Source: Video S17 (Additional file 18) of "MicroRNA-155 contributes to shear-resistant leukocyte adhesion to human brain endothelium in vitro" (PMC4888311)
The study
The authors flow labelled leukocyte lines over monolayers of the human brain endothelial line hCMEC/D3, a blood-brain barrier model, and test whether endothelial microRNA-155 affects firm adhesion.

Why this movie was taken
It is one condition of the flow assay. The endothelium was transfected with anti-miR-155 (an inhibitor) and treated with TNFα and IFNγ (1 ng/ml, 24 h). THP-1 monocytic cells carry the green dye CMFDA; the endothelium is unlabelled. Single fluorescence (FITC) panel, 10x objective, field stated as 640 × 480 µm. Shear is 0.5 dyn/cm2 for 5 min, then 1.5 dyn/cm2 for 30 s; stated recording time 5.5 min at 40 images per min (phase-contrast and FITC). No clock or scale bar is visible. Yellow arrowheads are an added overlay, at the same positions in the first and last frames; this caption does not explain them. Additional file 17 has the same caption, so the condition is inferred from caption and file order.

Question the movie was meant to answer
How do THP-1 cells behave on this treated endothelium under low flow and after the flow is raised?

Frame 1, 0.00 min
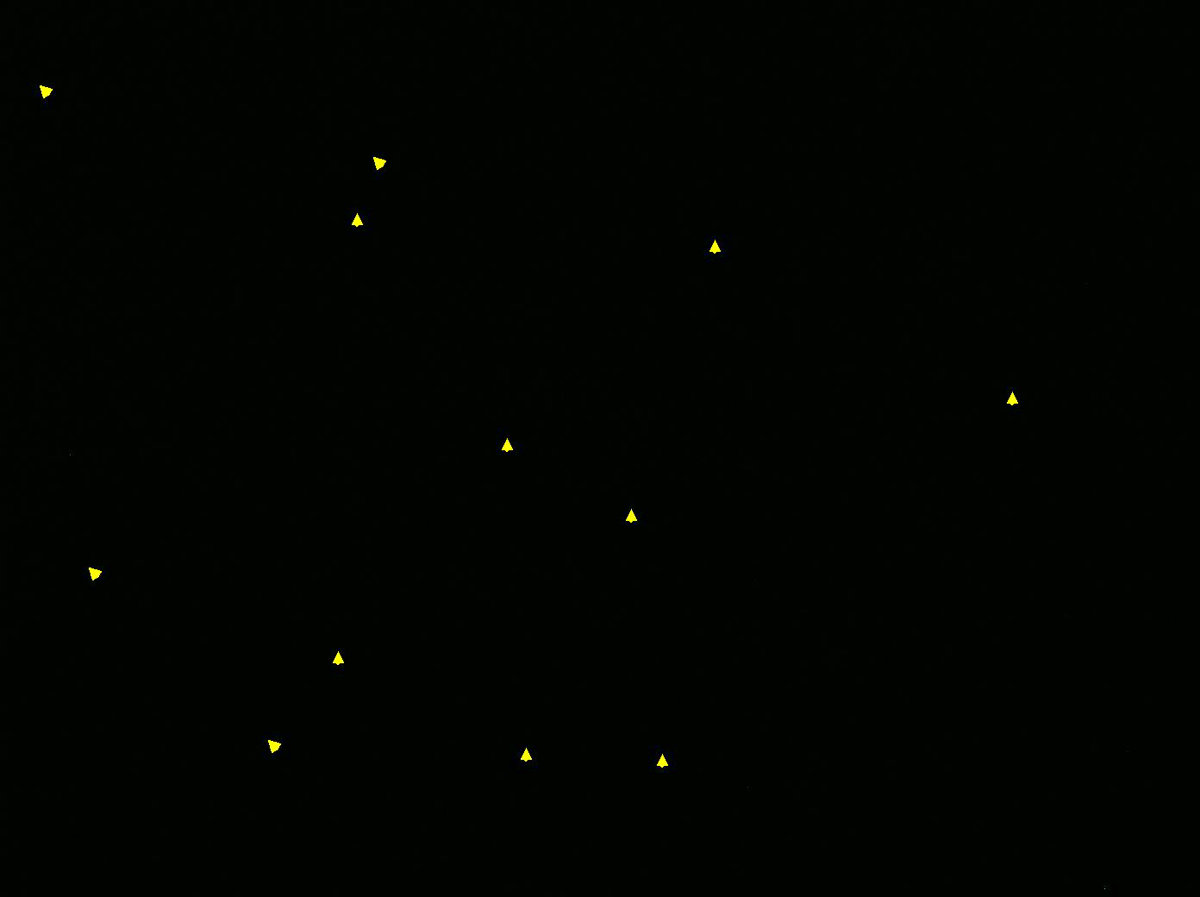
The endothelial monolayer is not yet holding any detectable THP-1 cells: the frame has no cell-sized CMFDA signal, even beside the twelve overlaid arrowheads. Those marks are already in place, so they are not evidence of adhesion now. The hCMEC/D3 cells are unlabelled and therefore invisible here, and their confluence and activation cannot be judged.

THP-1 monocytic cells carry CMFDA, which live cells cleave and trap, so each arriving cell should show up individually. In other work, TNFα and IFNγ drive brain endothelium to display adhesion molecules such as VCAM-1 and ICAM-1, along with chemokines. Monocytic cells engage these ligands through the integrins VLA-4 and LFA-1; as the integrins activate and cluster, brief tethering can become firm arrest. Inflammatory cytokines also raise endothelial miR-155, which is thought to favour adhesion, so anti-miR-155 would be expected to weaken capture without necessarily abolishing it.

The experiment first lets cells tether at 0.5 dyn/cm2, then loads their bonds with 1.5 dyn/cm2 to separate firm adhesion from weak contact. The system is probably at the start, before the THP-1 suspension reaches this field, so the empty surface is a baseline and not a sign that the inhibitor blocked adhesion.

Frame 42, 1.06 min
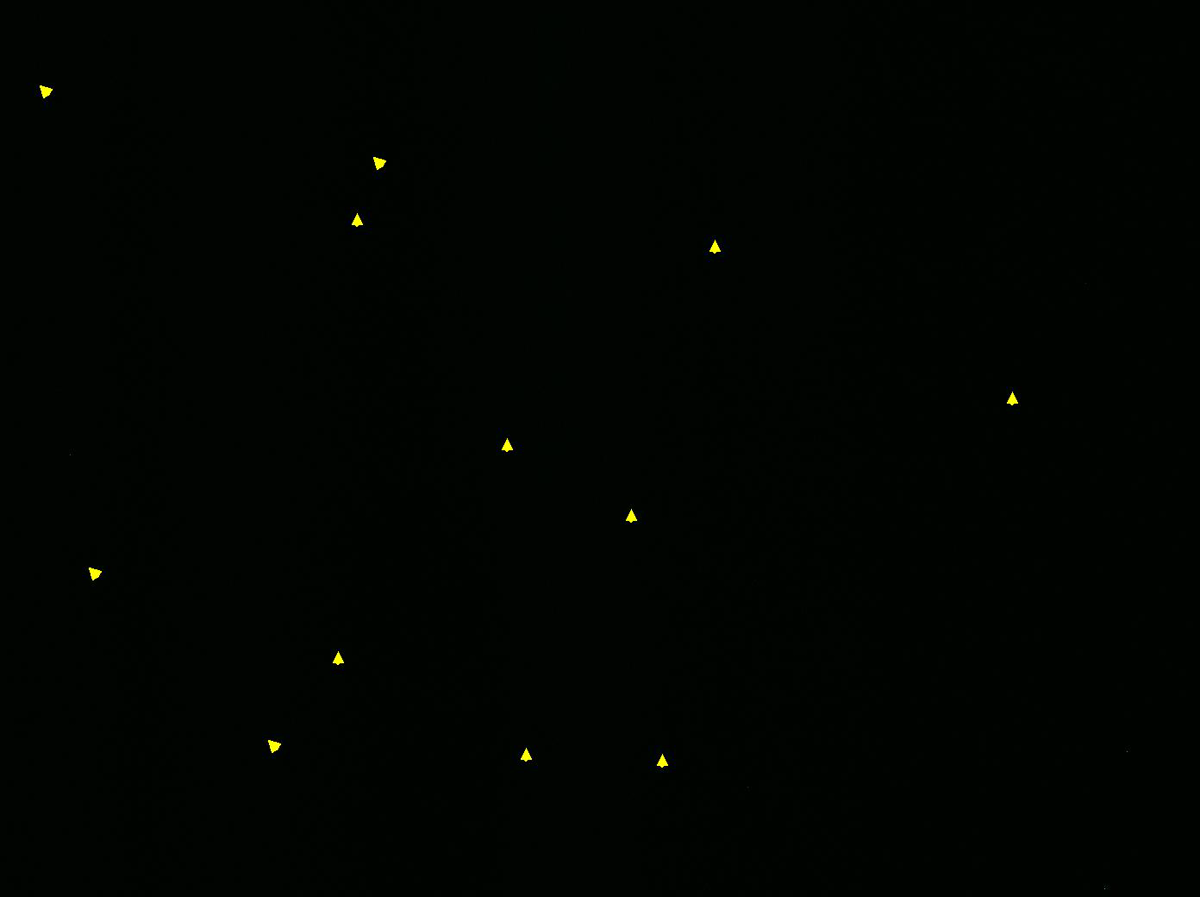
The endothelium has still captured no THP-1 cells after about a minute, but the suspension is probably just starting to pass overhead. Up to 1.03 min the field shows no change at all; at 1.06 min very faint, broad CMFDA bands appear along the flow axis. They are far wider than a monocytic cell, as expected for the first dilute cells, or dye released from them, high above the focal plane. No compact cell appears and stays, whether beside the arrowheads or elsewhere.

The empty first minute therefore probably reflects the time the suspension needs to travel through the tubing and chamber, and not a failure to bind. At 0.5 dyn/cm2, a cell drifting freely just above the endothelium should travel at roughly a few hundred micrometres per second and cross this field in a few seconds. Until THP-1 cells are seen passing close to the monolayer, this period says nothing about how anti-miR-155 affects capture.

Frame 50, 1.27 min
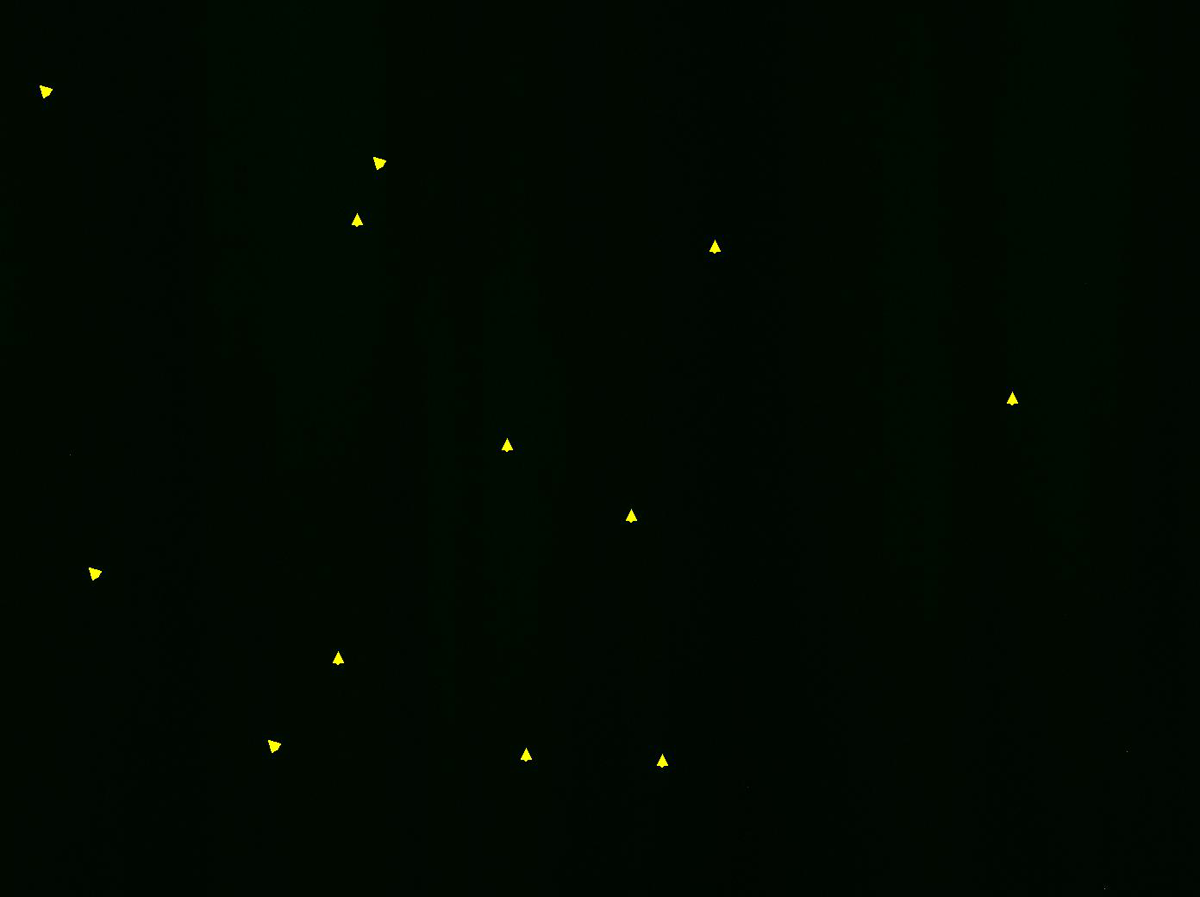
The THP-1 suspension is now reaching this part of the endothelium, with the cells still travelling in the fluid above it. The faint first bands of 1.06 to 1.11 min are followed by a CMFDA haze that rises steadily, and by 1.24 to 1.27 min it includes broad, parallel streaks that change position between frames. They are much wider than a monocytic cell and up to a few hundred micrometres long, as expected for cells well above the focal plane moving far during one exposure. Dye free in the medium could add to the haze but would not readily form separate streaks.

This supports the earlier guess that the delay was due to delivery. In laminar flow, mid-channel fluid arrives first; cells near the wall travel more slowly, and higher ones must sink before their integrins can meet endothelial ligands. No sharp, stationary cell appears, so adhesion has not begun here, and the effect of anti-miR-155 remains untested.

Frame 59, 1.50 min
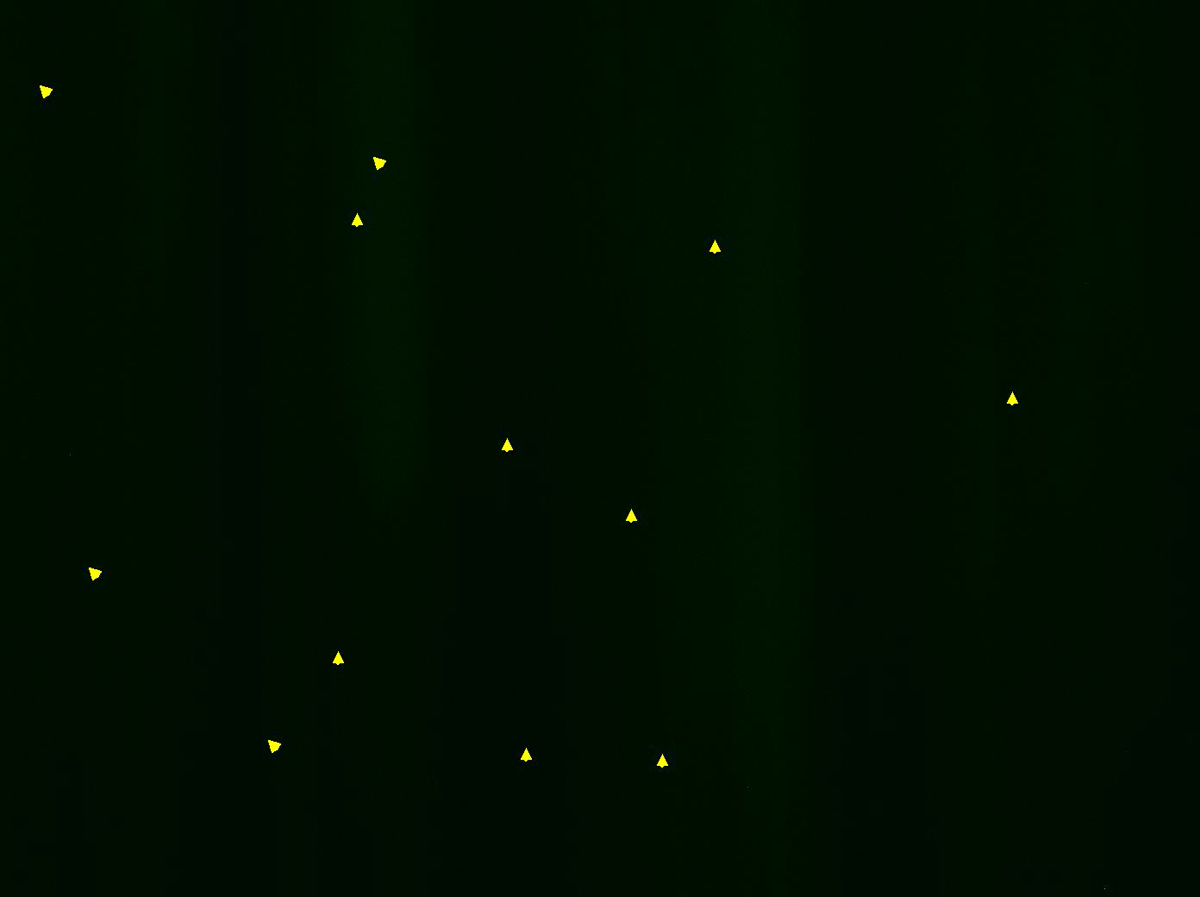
More THP-1 cells are now streaming over the endothelium, still carried in the fluid and not bound. Their CMFDA streaks are stronger than before, and some run the full length of the field along the flow axis. They lie in different lanes from one frame to the next, so each is probably a new cell or small group passing through. The haze between them also rises by 1.50 min, which fits more out-of-focus cells overhead, though free dye may contribute.

The streaks remain broad and blurred, so these cells are probably too high for their integrins to reach VCAM-1 or ICAM-1. Monocytic cells are slightly denser than medium and typically sink several micrometres per second, so near-wall contacts may lag behind this first wave by tens of seconds. No compact cell appears or holds its place, including beside the arrowheads. Supply is increasing, but capture by the anti-miR-155-treated endothelium is still untested.

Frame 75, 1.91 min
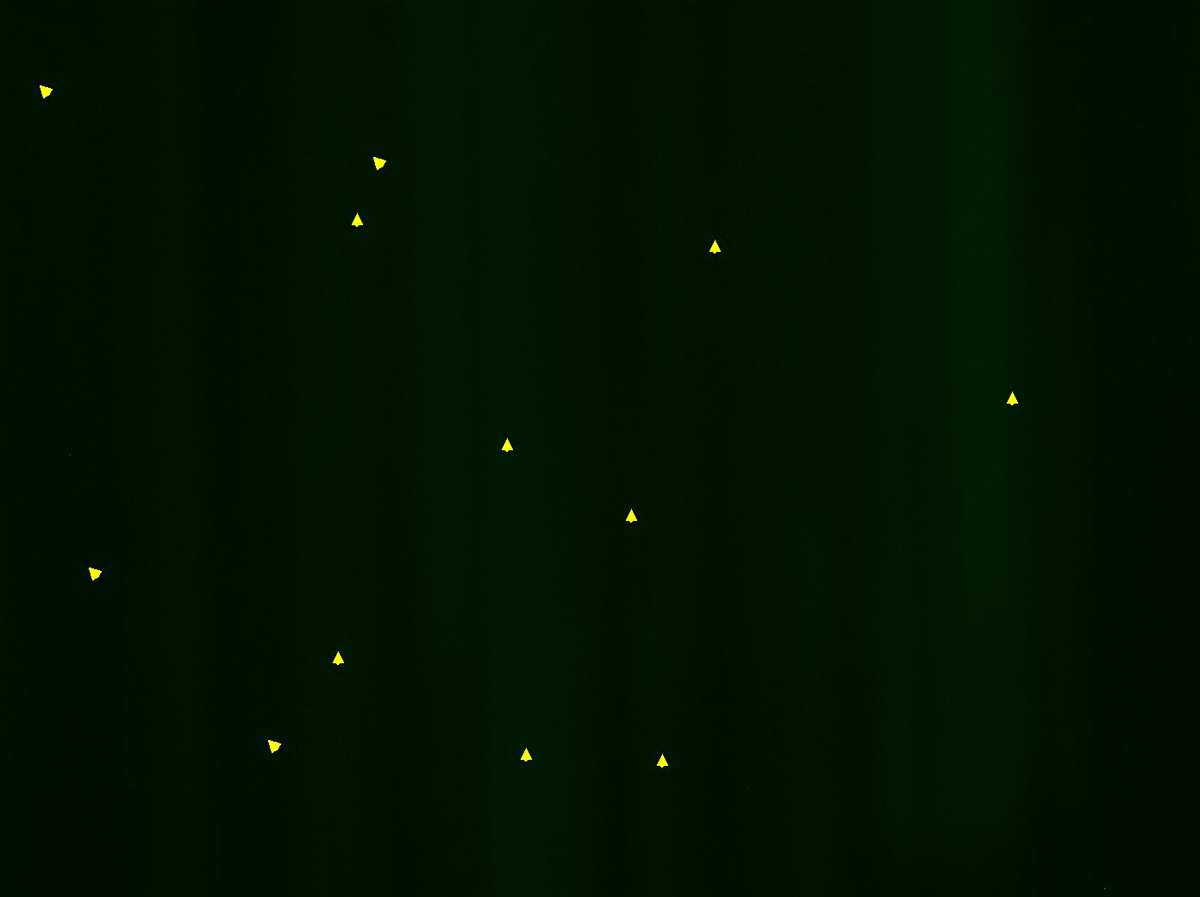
The THP-1 supply over the endothelium is still building, but the cells remain suspended in the flow and none has been captured. From 1.50 to 1.91 min, broad CMFDA streaks keep changing lanes between frames. By 1.91 min they overlap across much of the monolayer, and the haze is about the strongest yet. The rise is uneven, with dimmer moments around 1.63 and 1.78 min, as expected if cells pass overhead in irregular numbers.

No narrow streak or compact cell has appeared, so there is no sign yet of cells moving slowly near the wall, the step that should precede tethering. In blood, red cells help push leukocytes toward the vessel wall. If this suspension lacks red cells, as is usual in such assays, THP-1 cells must reach the endothelium mainly by sinking. The lack of adhesion therefore probably still reflects limited contact, and says nothing yet about anti-miR-155.

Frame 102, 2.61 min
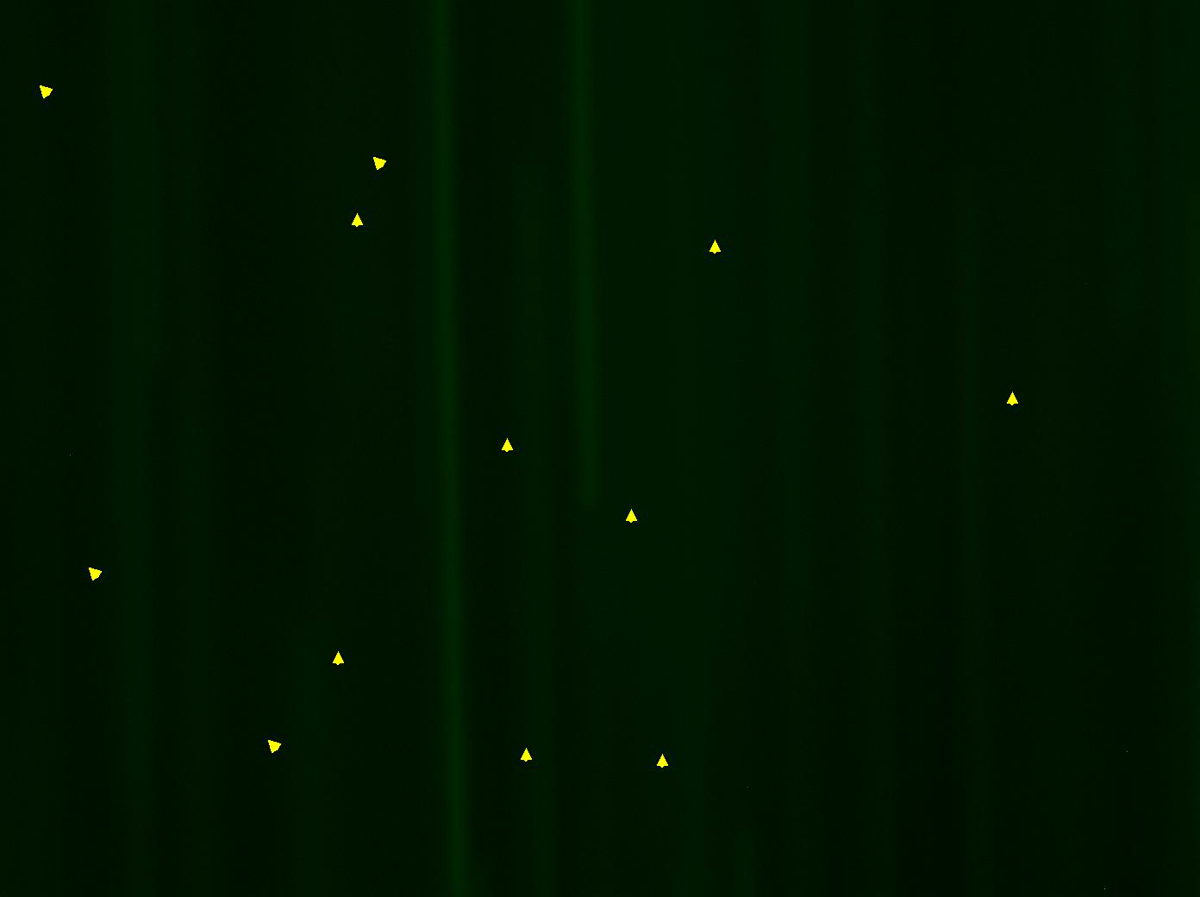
THP-1 cells are now probably travelling closer to the endothelium, as expected if they are sinking while the flow carries them. Up to about 2.14 min their CMFDA signal is mostly broad and diffuse; from about 2.19 min narrower tracks appear among the haze, and at 2.43 min one cell leaves a sharp, bright track about 430 µm long with both ends in the field. By 2.61 min two more tracks are clearly brighter than the haze and only slightly wider than a monocytic cell, which places those cells nearer the focal plane. One crosses the whole field and the other ends partway.

These cells are not yet interacting detectably with the endothelium. Covering over 400 µm within one frame interval of about 1.5 s means at least about 300 µm/s, far above the tens of micrometres per second or less typical of rolling on selectins or VCAM-1. No track persists in the same lane, and no compact cell remains, including beside the arrowheads. Delivery toward the wall is improving, but capture under anti-miR-155 still has not been seen.

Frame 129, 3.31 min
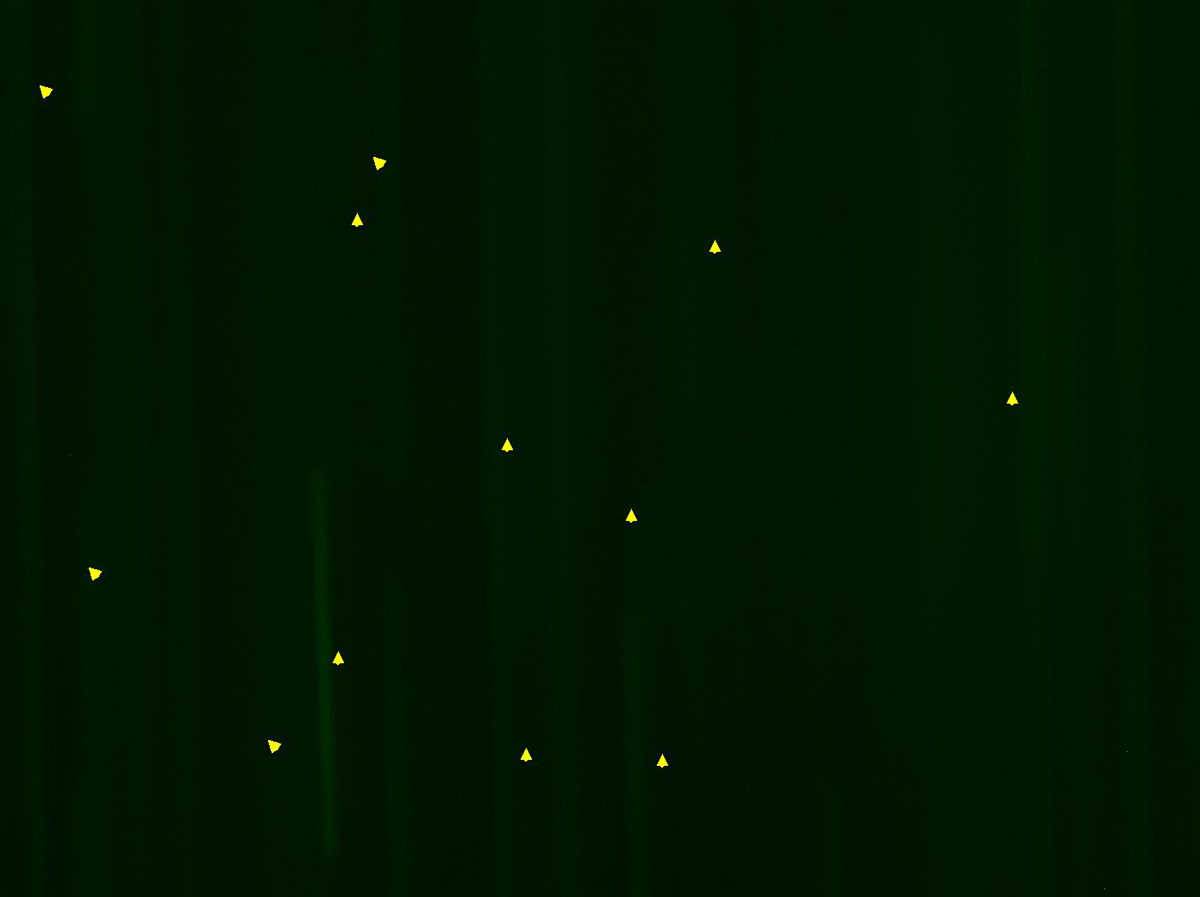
THP-1 cells are probably passing just above the endothelium now, but none is being held. From 2.76 min some cells leave narrow CMFDA tracks, close to a cell's width, with both ends inside the field; two of these, at 2.76 and 3.31 min, are only about 210 µm long, whereas other cells, including one at 3.20 min, cross the full 480 µm. If exposures are equal, the slow ones move at less than half that speed, as expected deeper in the slow fluid near the wall.

Slower here need not mean tethered: even spread over a full 1.5 s frame interval, 210 µm gives about 140 µm/s, still too fast for typical rolling. The track at 3.31 min is fairly even in brightness, with no bright end where a cell paused. It runs beside an arrowhead, yet no cell remains at any mark. Some cells may now be within reach of endothelial ligands, so weak capture is becoming a possible explanation, but sparse wall contact is still at least as likely.

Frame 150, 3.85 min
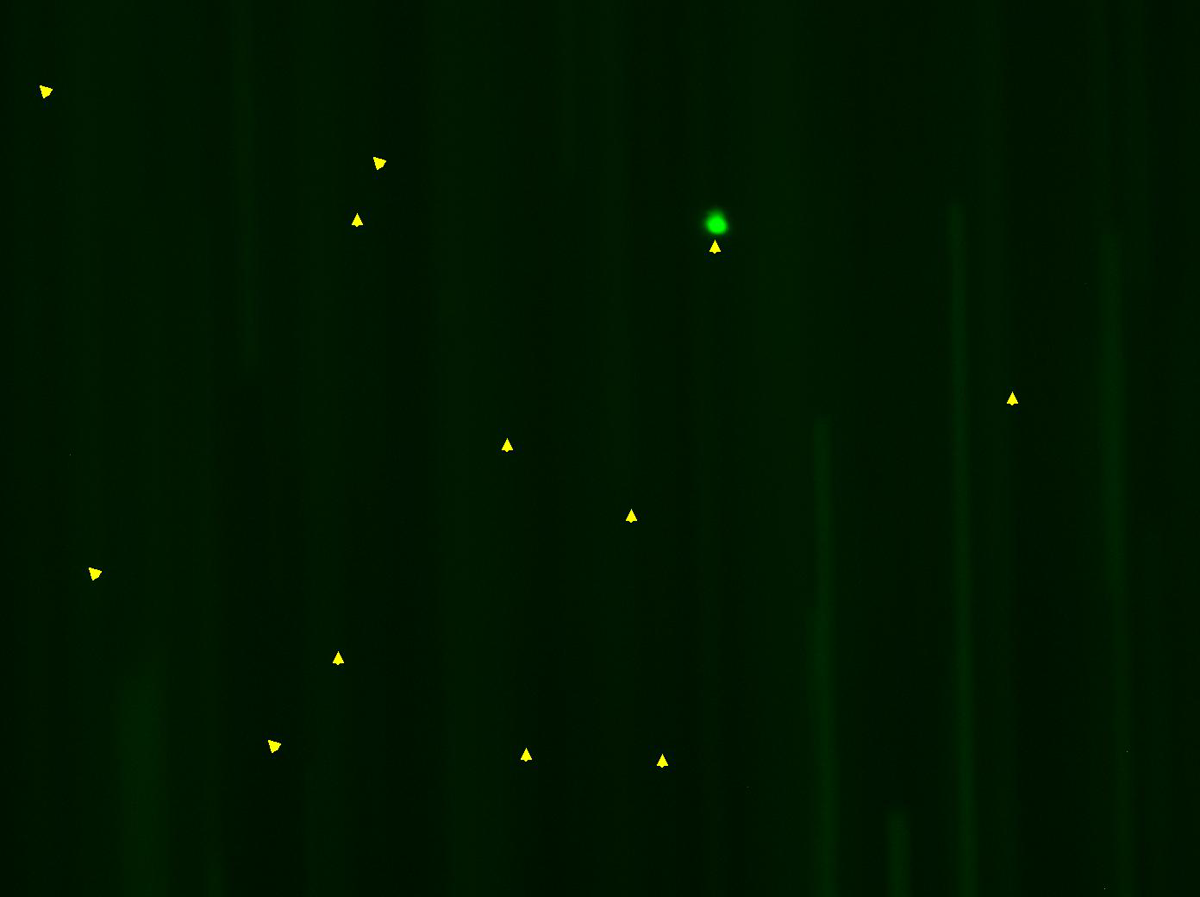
The anti-miR-155-treated endothelium has captured its first THP-1 cell, so the inhibitor has not abolished adhesion. A compact, CMFDA-bright cell about 13 µm across is present from 3.59 min and shifts only about 2 µm, mostly sideways, by 3.85 min, while other cells still streak past. Holding for about 15 s under flow means arrest, not rolling, probably through VLA-4 and LFA-1 bonds to VCAM-1 and ICAM-1. The cell stays roughly round, with no visible spreading. A track entering the field in its lane at 3.56 min, ending about 55 µm upstream, may be this cell arriving, but the link is unproven.

Another THP-1 cell probably made a brief tether: at 3.67 min its track has a bright knot with a slight sideways kink, suggesting a pause, and nothing remains there in the next frame. Both events lie beside arrowheads, which therefore probably mark contact sites. Wall contact is now evident, but one arrest cannot show whether anti-miR-155 weakened capture.

